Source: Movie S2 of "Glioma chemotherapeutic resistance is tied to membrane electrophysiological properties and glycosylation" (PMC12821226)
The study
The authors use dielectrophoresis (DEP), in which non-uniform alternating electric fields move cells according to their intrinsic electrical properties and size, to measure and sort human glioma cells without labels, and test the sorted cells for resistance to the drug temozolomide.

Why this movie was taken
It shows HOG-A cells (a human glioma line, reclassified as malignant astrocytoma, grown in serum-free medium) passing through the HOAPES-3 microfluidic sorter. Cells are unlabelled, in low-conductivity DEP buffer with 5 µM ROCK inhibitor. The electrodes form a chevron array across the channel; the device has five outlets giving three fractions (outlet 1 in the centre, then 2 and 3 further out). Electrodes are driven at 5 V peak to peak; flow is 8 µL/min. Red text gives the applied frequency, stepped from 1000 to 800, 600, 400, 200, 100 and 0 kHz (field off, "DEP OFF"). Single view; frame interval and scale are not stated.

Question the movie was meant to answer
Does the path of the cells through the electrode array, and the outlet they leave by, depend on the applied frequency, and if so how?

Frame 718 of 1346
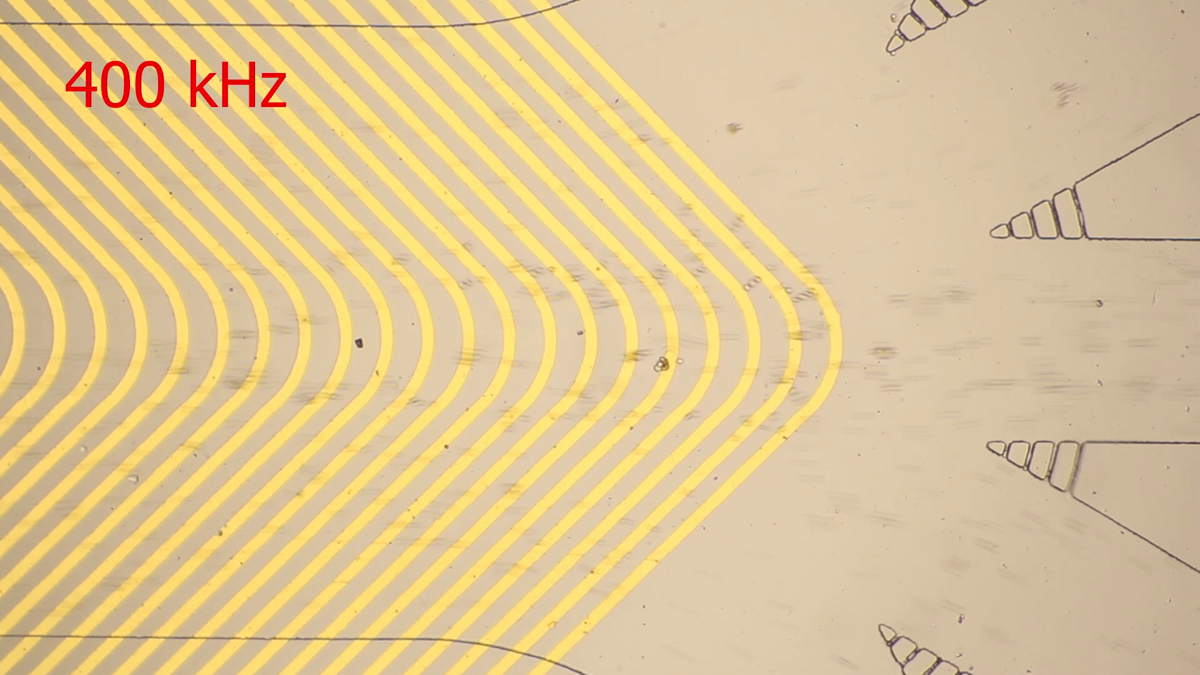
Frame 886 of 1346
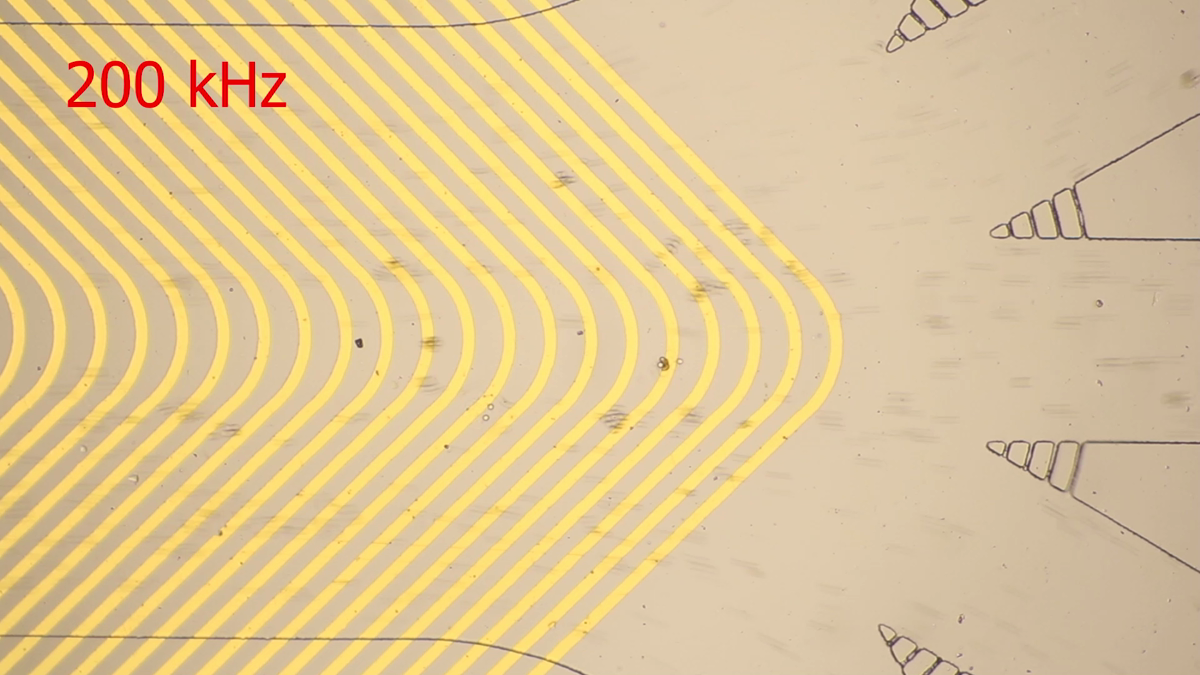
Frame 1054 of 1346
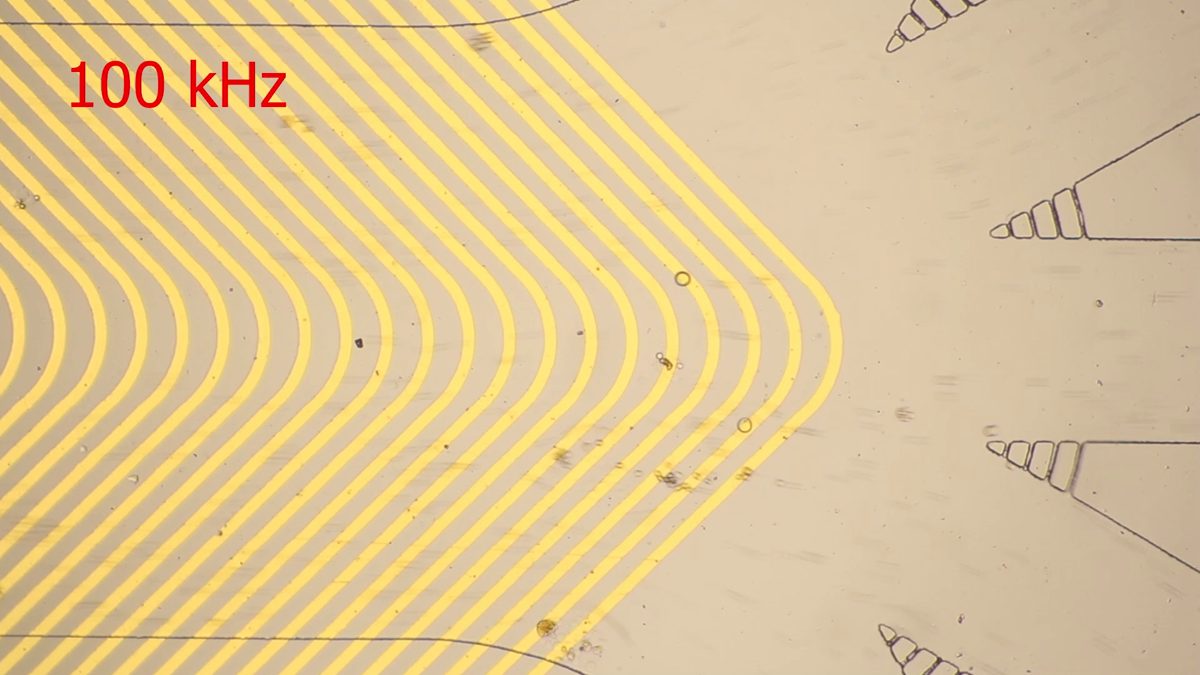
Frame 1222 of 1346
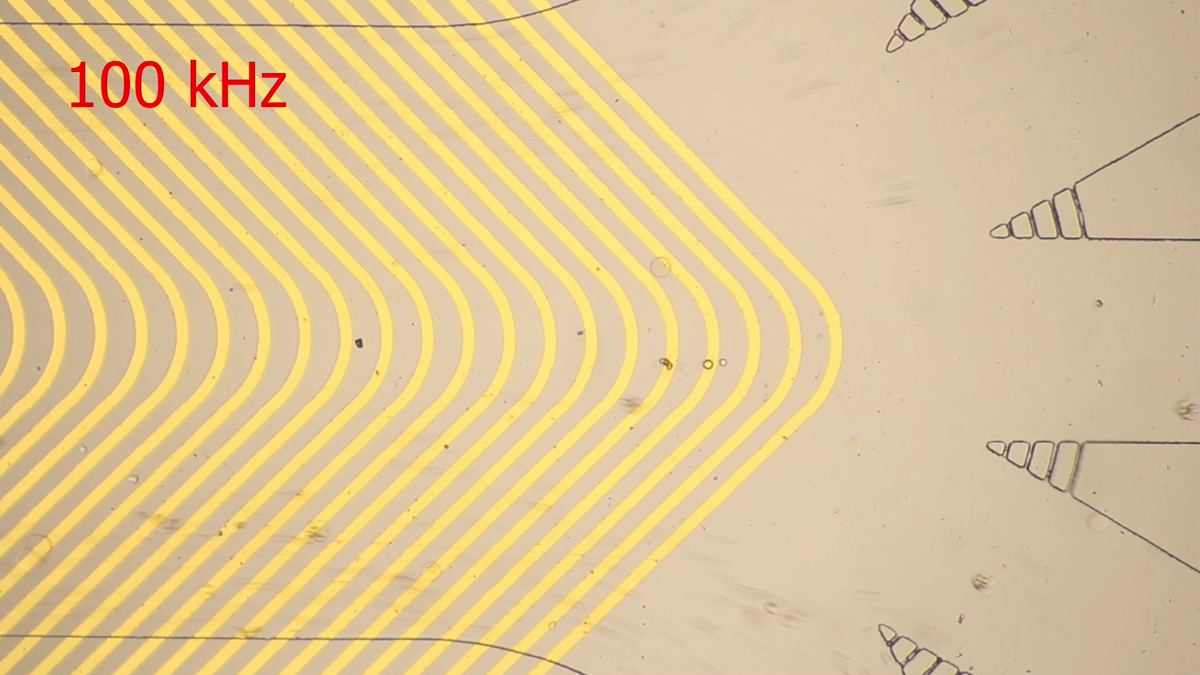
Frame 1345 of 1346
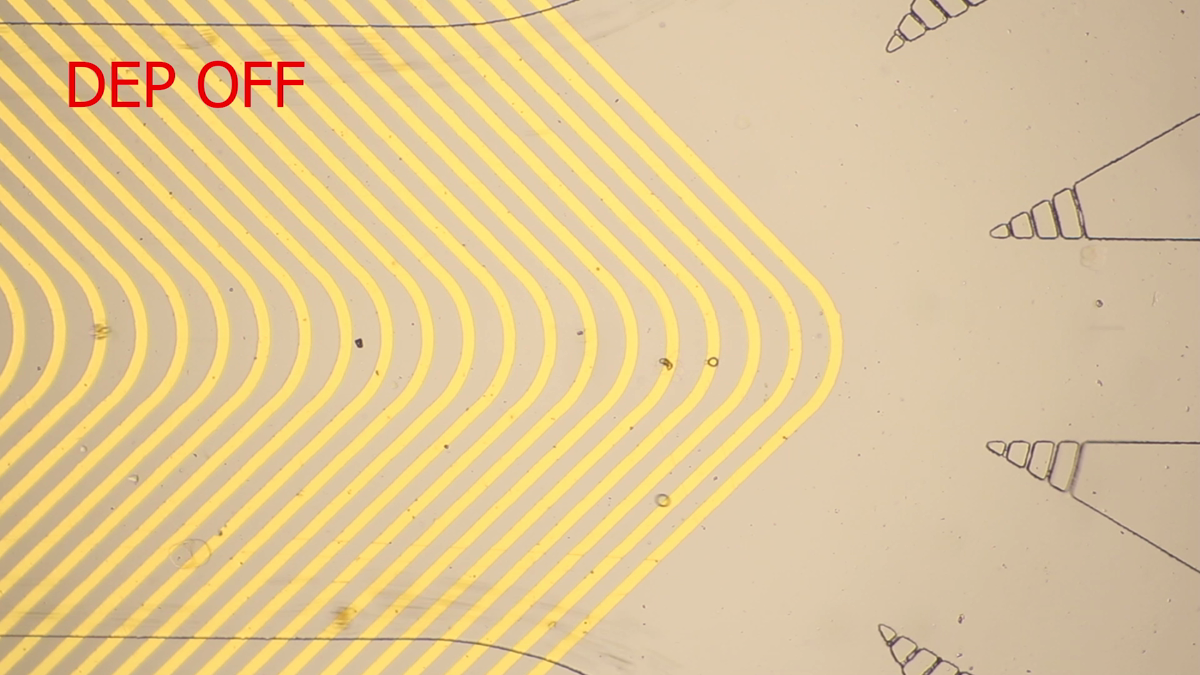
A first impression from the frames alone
Oversized round bodies keep to two inner lanes at 200 and 100 kHz while ordinary cells drop back to the walls. Seen: at 922, 961, 999, 1037, 1054, 1114 and 1153 most oversized ring-shaped bodies lie about one and a half electrode spacings from the axis, on one side or the other. They hold that offset over many electrodes. The lanes barely move at the step to 100 kHz, while single cells fall back into broad wall bands. At least one oversized body runs much farther out, so the rule is not absolute. Established: for a membrane-limited cell, crossover frequency falls as radius times specific membrane capacitance rises, so a large cell should keep positive DEP at lower frequency. Inference: either these cells are still guided to the place where the tips release them, or the upstream ridged section places large bodies there. The notes offer the upstream explanation but do not record the two symmetric lanes. If it is DEP, 100 kHz would isolate giant cells, which matters if they are polyploid and drug tolerant.

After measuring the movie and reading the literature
Giant round bodies flow off-centre at low frequency
In a cell sorter, 5 of 7 unusually large round bodies ran near the centre line at 1000 and 800 kHz while 6 of 7 ran roughly 50-90 pixels to one side at 200 and 100 kHz, but ordinary cells gather there too and one large body in a second movie was already at that offset before it met any electrode.

The deciding test, large bodies entering with the field off, cannot be done here: one body appears in 115 field-off frames. Nor is the array entrance visible in Movie S2. So cause is untested.

The sorter pulls attracted cells inward along slanted electrodes and releases them at rounded tips. The first reader saw oversized bodies in two inner lanes at 200 and 100 kHz while ordinary cells fell back to the walls.

The offset is there, loosely. I tracked ring-shaped bodies and checked the early ones in crops. At 1000/800 kHz, 5 of 7 ran within 26 px of the axis; two, both attached to other cells, ran at about -65 and -85. At 200/100 kHz, 6 of 7 reached 50-95 px, two on one side and four on the other, and one ran near +219. All 7 against 7 gives p=0.038; dropping the outlier, 0.073; four solo early bodies, 0.006. Only 2 of 6 held their offset; four drifted outward.

The lanes are not special to giants. With large bodies masked, ordinary cells also peak at 60-80 px at 400 and 200 kHz, close to where the arms bend and the gap widens, as the design intends. The difference is at 100 kHz: about 75% of the ordinary signal then lies beyond 160 px, while three large bodies stay inside about 80 px in the array.

This does not show that giants alone stay attracted. In Movie S1 one large body sat at 73 px, 0.24 of the half-width, before any electrode; another inside the array was at 131-110 px and moving inward, so the S1 evidence is mixed. The published HOG-A spectra cross zero near 15-20 kHz and are strongly positive at 100 kHz, so ordinary cells should not lose positive DEP there. Bodies seen early at 100 kHz also crossed most of the 40-pair array at higher frequencies, by my estimate.

Identity is open. Two of seven late bodies swelled, faded and nearly stopped. Lysis, spreading or defocus are possible; I see no nucleus.

The paper reports the general frequency shift and equal mean diameters across outlets, and what I read does not discuss these bodies. The nearest paper, the original device (PMC6853802), supplies both candidate causes: diameter-dependent alignment and release at weak tips. My best account, at 0.45, is entry inside the wall streams modified by a frequency-dependent pull. This is a small new case of known behaviour. A field-off run with the entrance in view would decide.

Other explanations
(a) DEP guidance with release where the straight arm meets the rounded tip. For: the last electrode bends inside about 70-80 px; the gap widens from about 17 to 30 px, as designed; ordinary cells peak there at 400 and 200 kHz. Against: outward drift in 4 of 6; one S1 body at the offset before any electrode. 0.27.

(b) Size lowers the crossover, so giants keep positive DEP at 100 kHz after ordinary cells lose it. For: at 100 kHz C, E and F are inside about 80 px in the array, ordinary cells mostly at the walls. Against: HOG-A spectra cross zero near 15-20 kHz and are strongly positive at 100 kHz, with midpoint about 30-40 kHz, so ordinary cells should not lose it there; G at +219; transit lag. 0.08. 

(c) Low-frequency loss of effective field, or electrode-driven fluid flow, pushes ordinary cells back. This would explain the clash with Fig S8G; untested. It is compatible with the best explanation. 0.1 as sole cause.

(d) Chance: p 0.006-0.12 by selection. 0.1.

(e) Identity, separate from the above: ghosts, swelling cells or droplets. For: smooth, no visible nucleus, 2 of 7 expand and fade. Defocus could mimic this. Cannot tell.

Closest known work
PMC6853802 (opened) is nearest: the original HOAPES. Same: positive DEP carries cells along 45-degree arms, wider and weaker tips release them, and aligner position depends on cell diameter. Differs: neural stem cells; no giant bodies followed against frequency in the passages read. 
PMC5727182 (opened): particles of different size move to different lateral positions in ridged channels; no DEP.
PMC12621959 / PMC13378550 (opening only): ridge positioning; the latter says independent of size, against a general size rule.
PMC5923373 (opening only): giant cancer cells after therapy; no DEP.
Left as new: only the description that a handful of oversized bodies changes lane with frequency. One search on giant-cell DEP showed no match, weak evidence of absence.

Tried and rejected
'Two lanes special to giant bodies': rejected, ordinary cells peak at 60-80 px at 400 and 200 kHz. 'Steady holding': fails for 4 of 6 bodies. 'All large bodies on the axis at high frequency': rejected, 2 of 7 were not. My earlier count of 5 early bodies left out short tracks; crops added two bodies and removed one clump. Repeated frames: none found. Checks gave no output and were rerun lighter. The detector found rings visible by eye but may miss bodies in crowds at 600-400 kHz.

